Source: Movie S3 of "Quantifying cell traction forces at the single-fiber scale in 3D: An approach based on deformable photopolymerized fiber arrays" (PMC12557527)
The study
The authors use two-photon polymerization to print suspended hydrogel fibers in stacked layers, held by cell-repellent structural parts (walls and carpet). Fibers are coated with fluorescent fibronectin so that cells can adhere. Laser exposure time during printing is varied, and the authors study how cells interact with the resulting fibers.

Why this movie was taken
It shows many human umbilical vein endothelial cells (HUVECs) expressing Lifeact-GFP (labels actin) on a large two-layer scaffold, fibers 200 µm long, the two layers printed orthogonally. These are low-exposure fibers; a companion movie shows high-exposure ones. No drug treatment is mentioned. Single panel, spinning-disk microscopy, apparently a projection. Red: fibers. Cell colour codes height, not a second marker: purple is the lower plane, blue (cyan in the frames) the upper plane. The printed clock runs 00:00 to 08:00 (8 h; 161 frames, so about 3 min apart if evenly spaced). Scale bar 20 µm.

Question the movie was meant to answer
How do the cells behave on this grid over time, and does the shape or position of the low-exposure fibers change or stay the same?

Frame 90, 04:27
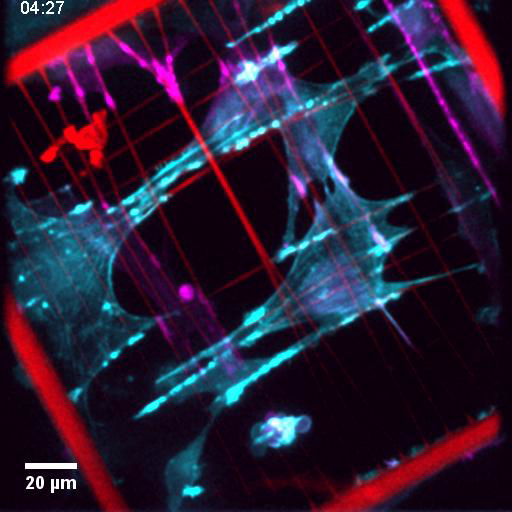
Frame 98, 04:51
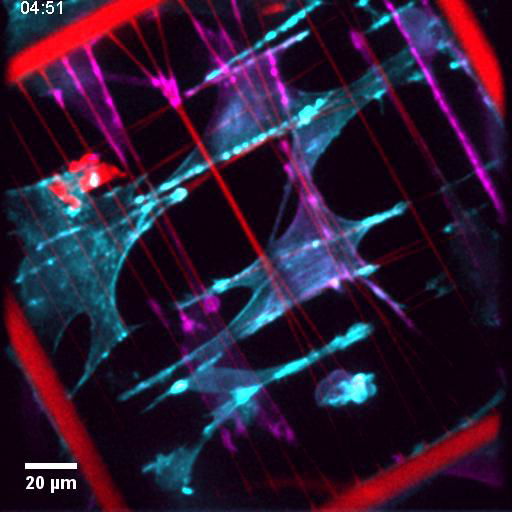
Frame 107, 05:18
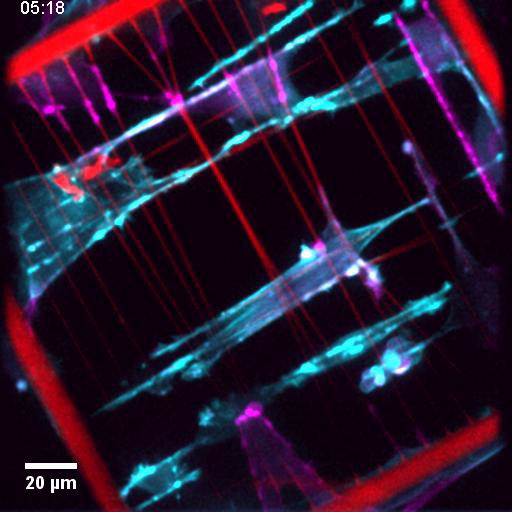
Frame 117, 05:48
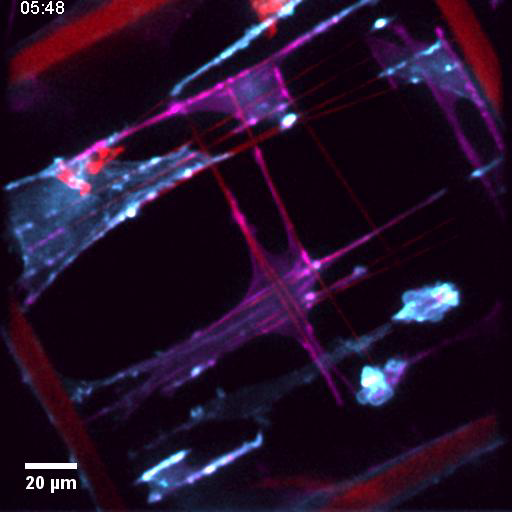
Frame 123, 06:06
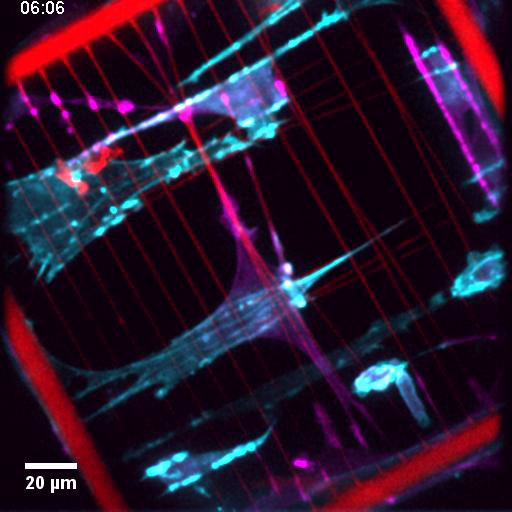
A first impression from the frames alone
A fiber bundle made by one cell outlives it and becomes a track for another cell. Seen: the long lower-layer cell retracts by about 04:06 and leaves several lower-layer fibers as one thick, largely bare strand. Over an hour later (05:27-05:54) the broad neighbor pushes clubbed processes along this strand and one thin strand beside it, although many single fibers cross the same gap. It then spans the thick strand with a concave sheet and bows it (06:24-07:12). Inference: pulling may rewrite the scaffold so that later cells choose tracks made by earlier ones, an indirect cell-to-cell communication through fiber bundling. The notes treat sticking and the later grip separately. One cell choosing one strand may be chance or simple proximity.

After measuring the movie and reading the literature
Cell reuses a neighbour's fiber bundle; preference unproven
In one case, soft fibers pulled together by one blood-vessel cell stayed together along a bare stretch for over an hour and a second cell then climbed them, but that cell already overlay the bundle and climbed a thin strand first, so nothing shows that it preferred the bundle.

The claim that later cells choose tracks made by earlier ones is not supported. It rests on one re-entry event, and of the two new processes made by the second cell at that moment, the first ran up a thin strand and only the second up the bundle. Tests of choice over many grids, with pre-made bundles or ablation, cannot be run from these movies.

What is seen is simpler. One endothelial cell drew at least three neighbouring soft fibers into a strand. Its actin then left the middle of the strand, which stayed at background signal for about 30 frames, about 1.5 hours by the printed clock. The cell did not leave fully: a bright clump kept hold of the top end. The second cell already lay across the lower end all this time. From frame 111 it spread along the strand in both directions and by frame 148 had bowed it about 21 µm. Speeds along bundle, thin strand and frayed fibers were similar, about 2-4 µm/min. Only persistence favours the bundle: the thin process withdrew and the bundle process stayed.

Why the fibers stayed together is inferred. The strand keeps one narrow width, then opens into a three-way fork whose position hardly changes while the nearby cell edge moves by tens of pixels; in frames 90, 106 and 110 the fork is in cell-free view. The paper describes these fibers as tension-dominated; taut fibers pinched only at the top should have separated sooner. Lateral sticking is the best reading. It is not a general rule: of three contacts I followed, this one stayed closed while bare and two parted, one within about 8 frames and one after about 10-15. The thick strand also reopens late. An actin-free membrane sleeve remains possible, since there is no membrane marker. In the stiffer-fiber movie no comparable bundle appears in the sampled frames.

The source paper shows the bare strand in Fig. 1F without comment, and its supplement treats contacting fibers as a segmentation problem. I found no account there of lasting bundles or reuse. Lasting bundling by endothelial cells on soft suspended fibers, with proposed guidance, is published, and a direct test in collagen found no benefit for later cells. What remains new is a single, clearly visible bundle used in turn by two live cells. A fair test would put bundles and single fibers equally under the cell and score entry and retention separately.

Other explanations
1) Later cells prefer tracks bundled by earlier cells: about 12%. For: the bundle process lasts while the thin one withdraws, 1 event. Against: entry order, prior overlap, comparable speeds, release of another strand. Single fibers left of x~200 lay under little or no lower-plane signal of this cell at frames 108-110, so they were not fair alternatives.

2) Bundle only held by cells at both ends, no sticking: about 20%. For: top clump and broad cell present throughout; two other contacts parted. Against: fork position does not follow the moving cell edge and lies in a cell-free gap.

3) Stiffer or larger adhesive strand explains persistence only: about 35%; untested here, though proposed for endothelial cells on soft mats.

4) Actin-free membrane sleeve glues or coats the strand: about 15%, cannot be excluded; this would partly meet the first reader's refutation condition.

5) Pure projection overlap: <5%; the merged strand bows as one object.

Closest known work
Nearest opened: PMC6327038 (passages read). Endothelial cells on soft suspended synthetic fibers recruit and bundle fibers laterally; reorganization largely remains after lysis; bundles are proposed to guide extension. What is left as new: one identified bundle in a regular array, bare for about 30 frames between use by two live cells. Preference is not added.

PMC10797481 (passages read): endothelial cells communicate mechanically through soft fibrous matrices; proposes protrusions favour fibers giving more resistance. Force transmission, not an abandoned track.

PMC8956187 (passages read): tested whether earlier cells leave collagen tracks for later ones; persistence did not depend on start time and paths were mostly unique. A negative for the general idea (HT-1080).

PMC6414652 (passages read): fibroblasts stretch and recoil soft fibers; recoil rather than lasting bundling.

Listing only, not opened: PMC5635002 (irreversible collagen remodelling, merging fibers), PMC4773852 (tumour-oriented collagen directs endothelial cells), PMC8257581 (migration guided by spatial memory).

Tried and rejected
Against my own sticking reading: 2 of 3 followed contacts parted; the strand reopens late; the top clump still holds one end; some cell process reaches the fork level at frames 84-88 and comes near it at 98-104, so only frames 90-96 and 106-110 give a clear view. Corrected: I earlier gave the cell edge as a fixed y265-285 and the expected separation as 17 px; the edge ranges from 246 to 297 and 10-17 px is fairer.

Against the track claim: entry order and speed. For it: persistence.

Artefacts: drift <0.5 px after frame 49, two dim frames (near 94 and 117) only. Fiber number from intensity is loose (uneven coverage, dimming). Automatic thin-strand tips after about frame 123 and lower tips after about 114 are contaminated and unused. The contact list is not exhaustive and no movie-wide census of protrusions was made; late red peaks may include cell signal.

